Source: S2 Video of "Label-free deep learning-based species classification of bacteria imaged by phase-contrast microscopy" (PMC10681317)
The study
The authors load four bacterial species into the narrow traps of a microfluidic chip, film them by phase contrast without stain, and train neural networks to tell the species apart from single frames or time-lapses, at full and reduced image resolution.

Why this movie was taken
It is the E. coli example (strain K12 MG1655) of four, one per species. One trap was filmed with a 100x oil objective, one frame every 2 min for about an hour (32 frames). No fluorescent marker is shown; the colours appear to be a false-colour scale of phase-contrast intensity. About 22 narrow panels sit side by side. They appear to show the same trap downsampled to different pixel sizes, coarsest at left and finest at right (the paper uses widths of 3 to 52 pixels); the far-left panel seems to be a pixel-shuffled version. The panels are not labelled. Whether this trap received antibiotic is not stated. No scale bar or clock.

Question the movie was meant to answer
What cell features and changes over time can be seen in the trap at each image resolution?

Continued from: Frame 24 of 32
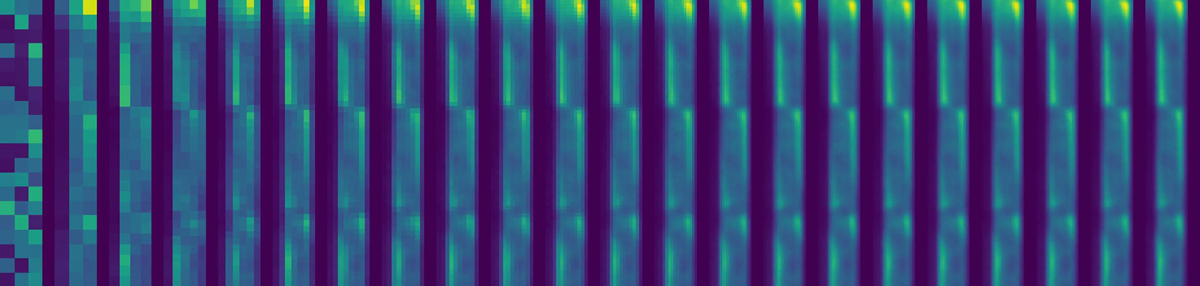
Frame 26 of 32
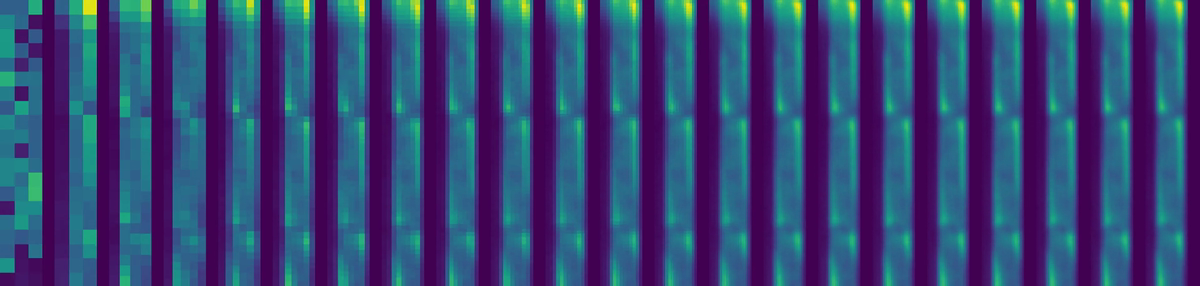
The first rod's inner daughter has swung across the channel while the outer one stayed put, the best evidence so far that the two can move independently. Its long light margin thins slightly, then within 2 min shrinks to a compact spot at the division site as a new margin opens along the opposite wall. The outer daughter's margin does not switch. In the same step the pale band across the site gives way to a dark crossing between light spots on opposite walls, the look of the older junction beyond it. Rounded new poles that overlap where they lean together would give that appearance. A sealed septum with split poles would permit this pivot, though a deep flexible constriction still might.

Elongation drives the file outward as before: the two daughters together gain about 8 to 9% in 4 min, at similar rates within error, compatible with doubling in 30 to 35 min. Neither shows a new constriction. Growth pressure probably tipped the inner rod over, since a slightly wide channel lets it rest against either wall; the undivided first rod tipped in the same way early in the movie.

The coarsest ordered panel records this swing clearly but holds the division site in one pixel row, hiding its slower advance.

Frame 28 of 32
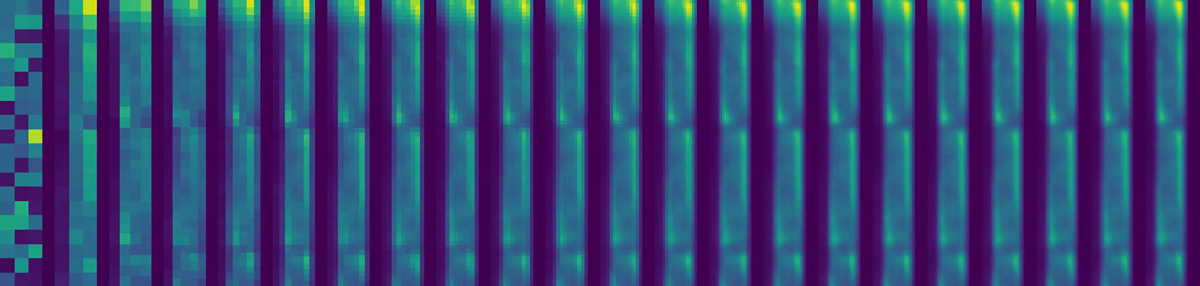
Both daughters of the first rod keep elongating, and the inner one holds the position it swung into, so that pivot was not a passing wobble. In both frames it keeps its margin along the new wall and the compact spot at the division site. It now slants across the channel the same way as the outer daughter, a zigzag that lets growing rods pack end to end in slightly spare width. The lasting offset favours separated or nearly separated daughters, though sealing is still not shown.

From the fixed bright end, the division site moves about half as far as the old junction. Each daughter therefore gains roughly 9 to 11% in 4 min, again suggesting doubling in about 30 min, presumably through continued side-wall synthesis. The darker patch near the outer daughter's midlength moves outward with it, possibly reflecting its nucleoids, but neither daughter shows a new constriction.

The coarsest ordered panel advances the junction about two pixels and the division site one, so here it preserves the graded growth.

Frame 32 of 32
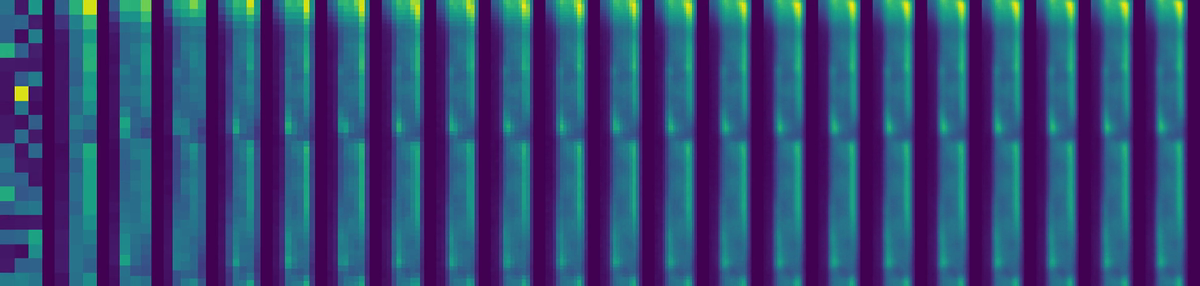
Both daughters of the first rod elongate normally for the first 4 min of this interval, and the recording then stops. Up to frame 30, the division site and old junction move outward from the fixed bright end, the junction nearly twice as far. The daughters together gain about 9%, again compatible with doubling in about 30 min, and push the neighbour beyond the junction almost out of view.

Frames 31 and 32 are copies of frame 30: even the fine grain of the image does not change, which living cells and a camera could not produce. The standstill is therefore not growth arrest or a drug response, and the last cell image is at 58 min.

The zigzag packing persists. By frame 30 each daughter is about as long as the first rod was when its division line first showed, with a darker patch near the inner daughter's midlength, but neither daughter shows a new constriction; septum sealing remains unproven. The two coarsest ordered panels also show the advance and then the frozen image, while the shuffled panel keeps changing regardless.

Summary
E. coli* rods in this narrow trap lengthen in series, and each pushes the rods ahead of it away from the fixed inner end, so boundaries farther out move faster. New side-wall peptidoglycan and turgor presumably drive this growth. The innermost rod and its descendants lengthen about 3.6-fold by frame 30 (58 min), a steady doubling in about 32 min. A crosswise line appears faintly near the middle of the second rod at frame 11 (20 min) and is a clear band by frame 14 (26 min); the first rod's is faint at frame 14 and clearer from frame 15 (28 min). FtsZ-guided septum synthesis probably produces both constrictions. Elongation continues meanwhile, and halves lean toward opposite walls by frame 17 (32 min). The bands then slant, in the second rod at frame 19 (36 min) and the first at frame 21 (40 min), probably as new poles part. The second rod's site leaves the view by frame 22 (42 min). At frame 26 (50 min) the first rod's inner daughter swings across the channel and its site turns from a pale to a dark crossing, suggesting near or complete separation. Final sealing is never resolved. Frames 31 and 32 are copies of frame 30, and the effect of any antibiotic cannot be judged, though growth is not visibly inhibited.

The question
The movie answers this partly. Finer panels show junctions, side margins, crosswise septal bands (frames 14 to 16), the slanted division site (frame 21), internal texture and graded elongation (frames 1 to 8). Many of the finest panels look alike, so extra pixels add little visible cell detail. In the two or three coarsest ordered panels, boundaries merge and septa shrink to single pixels or vanish, while growth becomes uneven one-pixel steps. Large changes still survive there, including overall outward movement and the pivots (frames 2 to 3 and 25 to 26). The leftmost panel loses cell order and motion, and its pixels seem to be drawn at random rather than only reordered. Unlabelled panels prevent assigning exact pixel limits, and one species cannot show which features distinguish species.

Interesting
1. The first two rods are probably sisters. Their junction starts with the same pale, slanted crossing that the first rod's own division site shows around frames 20 to 21, it turns dark by frames 6 to 8 as that site does at frame 26, and the rods are of similar length and constrict within a few minutes of each other. If so, one cycle took about 40 min. Confidence is moderate, because their birth was not filmed. Longer lineage movies with FtsZ-GFP could compare sisters with unrelated neighbours.

2. The inner daughter swings to the other wall while its sister stays put (frames 25 to 26), then holds that position. The undivided first rod swung the same way at frame 3 and drifted back by about frame 10, so tipping in spare channel width does not by itself prove separation. The change from a pale to a dark crossing at the same moment is the stronger sign that poles had parted. A membrane dye plus cytoplasmic photobleaching would test sealing, and varying channel width would test confinement.

3. Rods elongate without visible slowing during constriction: the doubling time stays within about 10% through the movie. In other fast-growing E. coli, side-wall growth slows by about 30% during constriction (PMC5603902), a change in one rod that this file-wide measure could partly hide. By frame 30 each daughter is about as long as its mother was when her band first showed, yet has no new septum. E. coli is known to add a constant length per cycle on average (PMC6890467), but one cycle cannot test that here. Filming several generations could, with a nucleoid marker to follow chromosome segregation.

